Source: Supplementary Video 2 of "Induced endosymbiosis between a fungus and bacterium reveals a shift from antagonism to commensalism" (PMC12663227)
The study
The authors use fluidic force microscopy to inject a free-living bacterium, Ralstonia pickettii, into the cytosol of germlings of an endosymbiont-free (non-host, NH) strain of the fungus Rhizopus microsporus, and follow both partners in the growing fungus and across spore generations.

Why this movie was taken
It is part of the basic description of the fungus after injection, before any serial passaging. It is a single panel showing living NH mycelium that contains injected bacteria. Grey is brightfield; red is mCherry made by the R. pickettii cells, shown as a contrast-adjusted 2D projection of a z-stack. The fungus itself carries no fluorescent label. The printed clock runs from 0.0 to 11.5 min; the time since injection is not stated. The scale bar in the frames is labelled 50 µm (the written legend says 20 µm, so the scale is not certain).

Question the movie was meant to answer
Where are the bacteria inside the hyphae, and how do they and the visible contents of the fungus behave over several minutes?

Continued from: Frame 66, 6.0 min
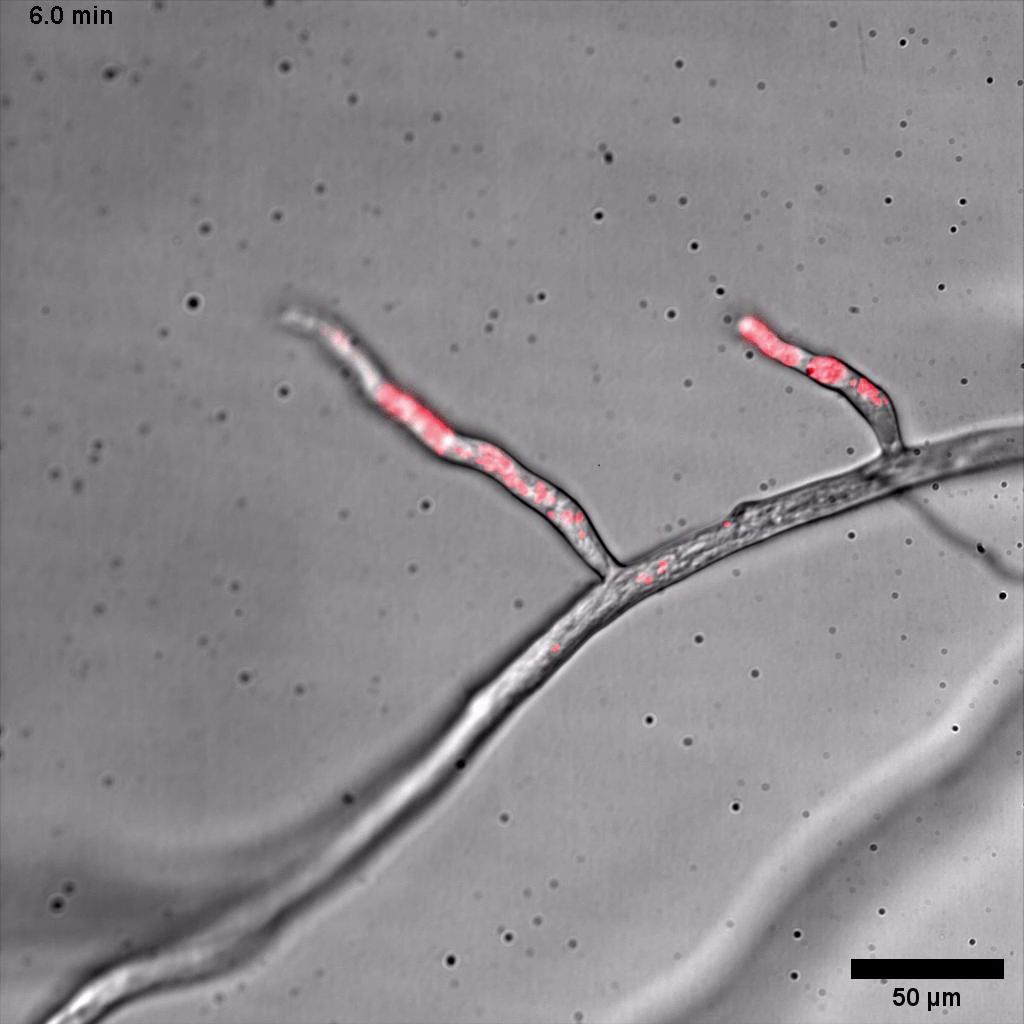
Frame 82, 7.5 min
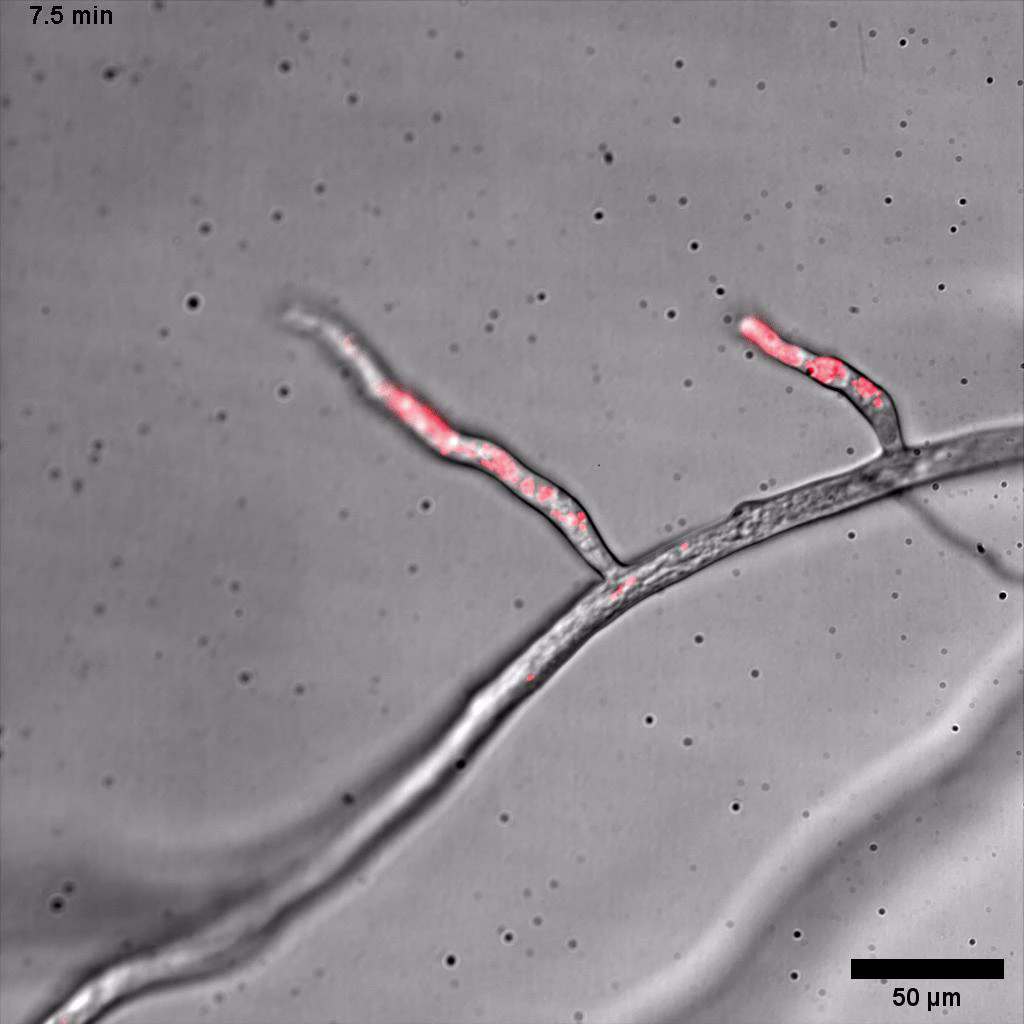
The parent hypha's cytoplasm carries the lagging bacterial group up to and alongside the longer branch's junction, and the group stays in the parent tube. It advances about 10 to 11 µm, somewhat faster than over the previous minute, and its two clumps draw out into one streak along the tube, as a current with unequal local speeds would do. Its earlier delay was therefore temporary, and any obstacle there was passable.

The bacterium released from the bulge moves about 15 µm and gains on this group, while the leading spot covers about 12 µm. Faint mCherry also returns far downstream, where some was present during the first two minutes, so bacteria already occupy distant hypha. At the speeds measured here, the spots lost from view at about 3 to 3.5 minutes would not have travelled that far, so the signal probably marks other bacteria coming into focus or drifting through.

In the longer branch, the lone basal spot is no longer separate; it probably moved tipward into the neighbouring clump, away from the parent stream. Bacteria beyond it separate into rounder clumps, and the apical signal fades further as the tip blurs. The short branch's basal group only regroups, and neither tip visibly lengthens.

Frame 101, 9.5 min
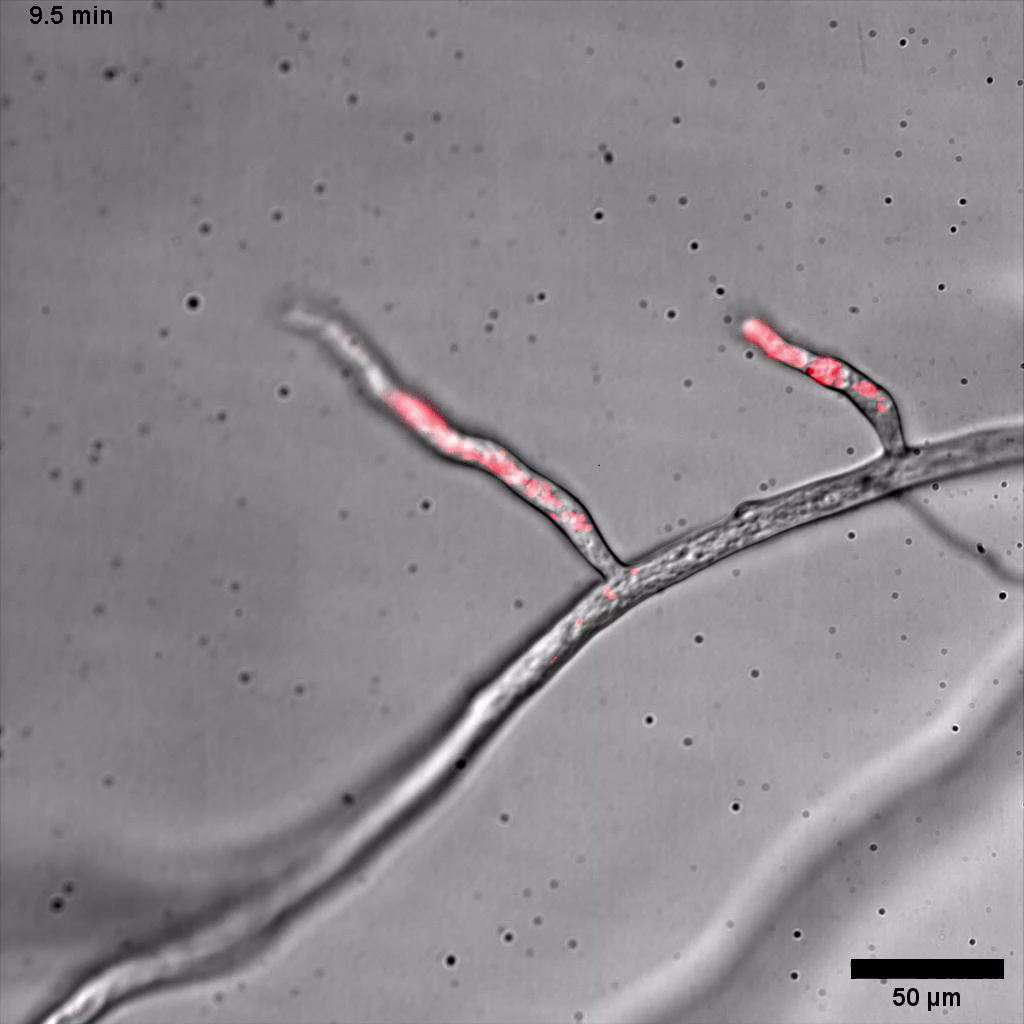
The parent hypha's cytoplasm pulls the loose bacterial group apart as it passes the longer branch's junction, so the streak was separate cells or small groups without a lasting bond. It resolves into at least three mCherry spots: the front one travels roughly 29 µm in two minutes, about 0.24 µm/s, while the rearmost gains only about 8 µm and lingers beside the branch opening. Unequal streams probably cause this, perhaps with an eddy or organelles slowing flow at the junction.

The bacterium released from the bulge covers about 18 µm, but it nearly pauses near 9 minutes and then moves quickly to the junction. Such stop-and-go movement suggests crowded, locally variable flow, though intermittent motor pulling remains possible. It does not enter the branch.

The former leading spot dims and disappears in the blurred downstream stretch, probably by leaving focus. In the longer branch, the rounded clumps run together again while the basal clump stays, so their separation was reversible. The short branch's basal group again only regroups, and neither tip lengthens.

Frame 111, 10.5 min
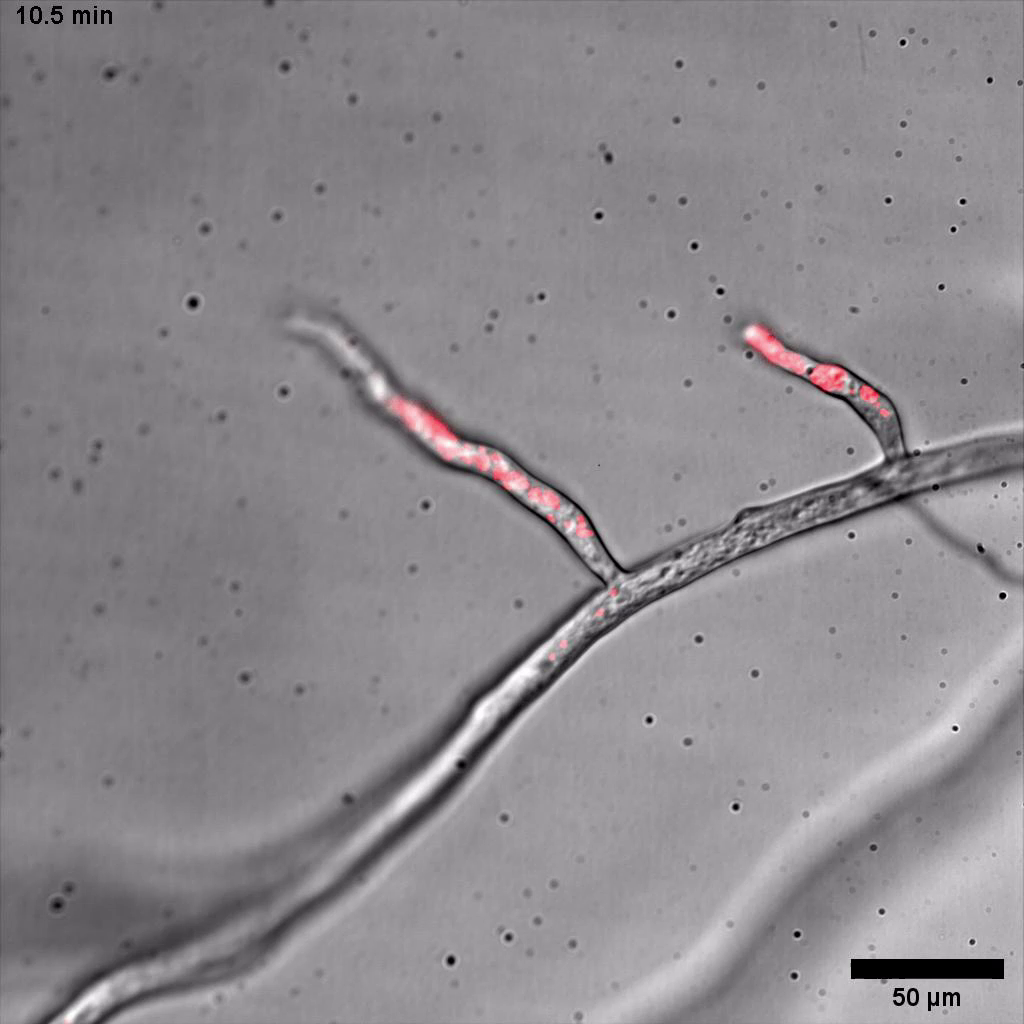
The parent hypha's cytoplasm sweeps most of its visible bacteria past the longer branch's junction, and the bacterial spot lingering at the opening splits. After allowing for a shift of the whole hypha by about 2 µm, one part travels about 20 µm in the minute and nearly catches the spot ahead, which covers about 13 µm. The other moves only about 5 µm, while the bacterium from the bulge gains about 8 µm and stays in the parent tube. Starting together, then moving at fourfold different speeds, the two halves probably occupied neighbouring fast and slow streams.

No spot follows from upstream between the branches, so neither packed branch visibly seeds the stream now. The front spot fades, probably out of focus, and faint mCherry reappears far downstream, consistent with long-distance carriage, though its source is unknown.

In the longer branch, bacteria again separate into rounder clumps while the core and basal clump hold. The short branch changes little, and neither tip visibly lengthens.

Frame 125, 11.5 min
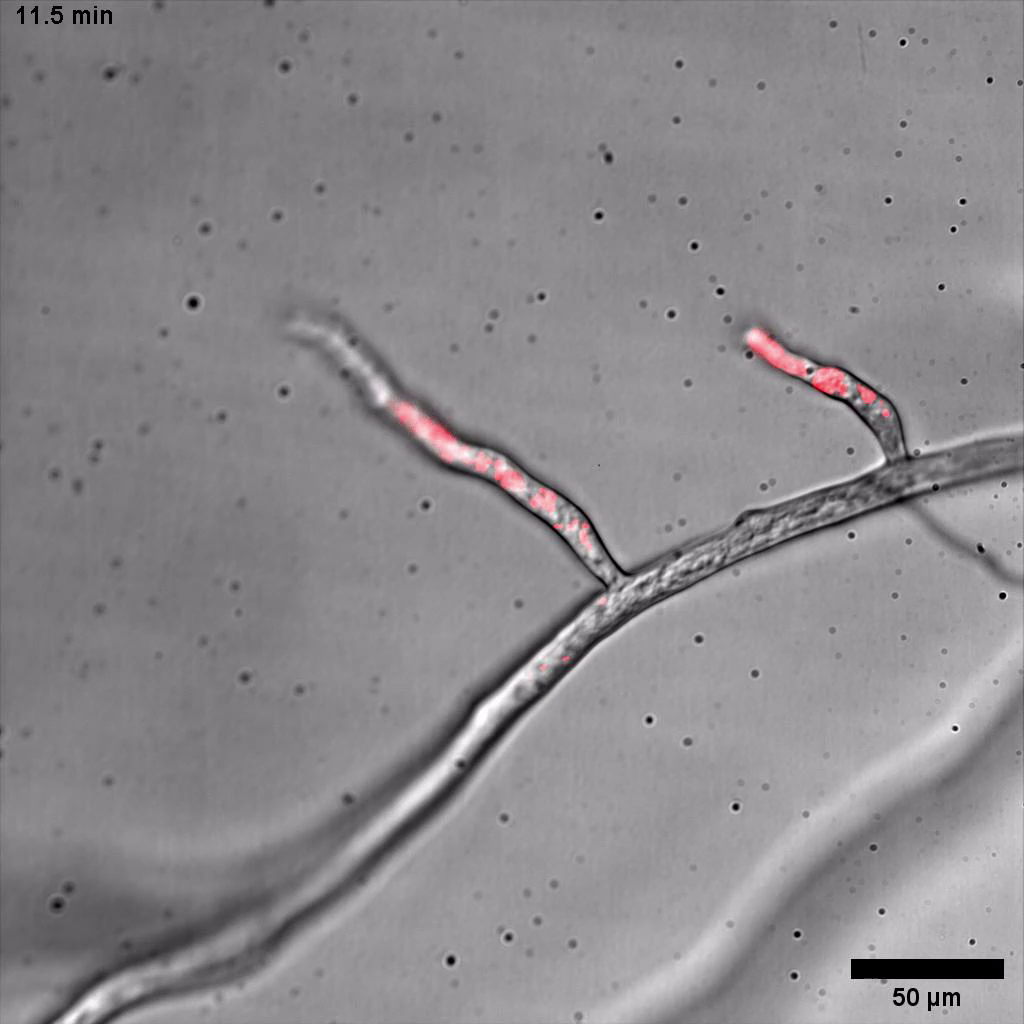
The parent hypha's cytoplasm still flows downstream, its granules advancing about 4 µm in the last half minute, but bacteria ride it unevenly past the longer branch's junction. The bacterium from the bulge holds still at the branch mouth for half a minute, then moves about 4 µm on along the parent tube, a second stop-and-go step. Farther on, three mCherry spots become two. The next bacterium moves about 18 µm, mostly in the first half minute. The two leading spots meanwhile close up into one elongated patch at 11.0 minutes, and by 11.5 one clear spot remains with only a faint trace ahead of it, so one of them has probably left focus. No bacterium follows from upstream, and the far-downstream signal disappears.

In the longer branch, the basal clump stretches a few micrometres toward the neck without passing it, so bacteria there remain movable, and the clumps beyond separate again.

Over 11.5 minutes, host flow carries sparse bacteria along the parent hypha while the packed branches only reshuffle theirs. Continued streaming shows a physiologically active host. The branches show no clear growth, perhaps because bacteria crowd them, but without an empty branch for comparison that is a guess.

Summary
*Rhizopus* hyphae have few cross-walls, so flowing cytoplasm can carry anything suspended in it, including injected *R. pickettii*. At 0.0 min the bacteria already sit in two settings: densely packed in two side branches, and scattered in the parent hypha. From 0.5 min onward the parent's cytoplasm carries sparse bacteria one way, from the short branch's junction past the longer branch. They typically move at about 0.1 to 0.3 µm/s, and the unlabelled granules around them go the same way at about 0.11 to 0.13 µm/s on average. These speeds use the printed 50 µm bar, which makes the parent about 11 µm wide; a 20 µm bar would make it about 4 µm, narrower than hyphae in the study's other movie of this strain. Flow is uneven: one bacterium lingers at a bulge until about 5 min, then leaves, and a loose group passes the longer branch's junction from 7.5 min and is pulled apart by 9.5 min. By 11.5 min no labelled bacteria remain between the branches. The packed branches do not join the stream; their clumps repeatedly split and merge, and mCherry fades from the longer branch's apex as that tip blurs. Neither branch visibly lengthens. Bulk flow probably carries the bacteria, though motors are not excluded.

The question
The movie answers it partly. Bacteria lie within the outlines of the hyphae, crowded in the branches and sparse in the parent (0.0 min). Parent bacteria travel with the granular contents, in one direction and at a similar average pace, with local delays (5.0, 9.5 and 11.5 min). In the same fungal species, the natural endosymbiont *Mycetohabitans* moves both with and against the flow and faster than it, probably on microtubules, whereas implanted *E. coli* follows the flow [PMC11560845]; *R. pickettii* here behaves like the latter. Branch bacteria regroup, and none is seen crossing a junction. This supports passive carriage by a live, streaming host. It does not show whether bacteria lie free in cytosol or within vacuoles, because no fungal membrane is labelled. Division, lysis and the origin of the crowding were not observed, and bacteria leaving focus limit tracking.

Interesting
First, the branches keep dense bacteria while flow passes their bacteria-poor necks, and the granules in the longer branch's neck show no steady drift. A cross-wall, crowding or simply a dead-end branch could isolate them. Dense *E. coli* implanted in this fungus provoked cross-walls around it [PMC11560845], but none is clearly visible at either neck here. The contrast is clear, its cause unknown. Cell-wall staining and a photoactivated cytosolic dye would test whether the necks are sealed.

Second, mCherry disappears from the longer branch's apex, leaving a zone roughly 35 to 40 µm long with little signal by 11.5 min. The apical clump fades in place while the tip loses about half its edge sharpness and the junction stays sharp, so loss of focus probably explains most of it. The front of the packed mass may also draw back slightly. Deeper z-stacks with a fungal membrane marker would decide.

Third, packed bacteria in the longer branch repeatedly separate into rounded clumps and rejoin. Unlabelled vacuoles might push between them, or vacuoles might enclose them. I am confident of the reshaping but not of the cause. A vacuolar membrane marker, with electron microscopy, could distinguish these possibilities.

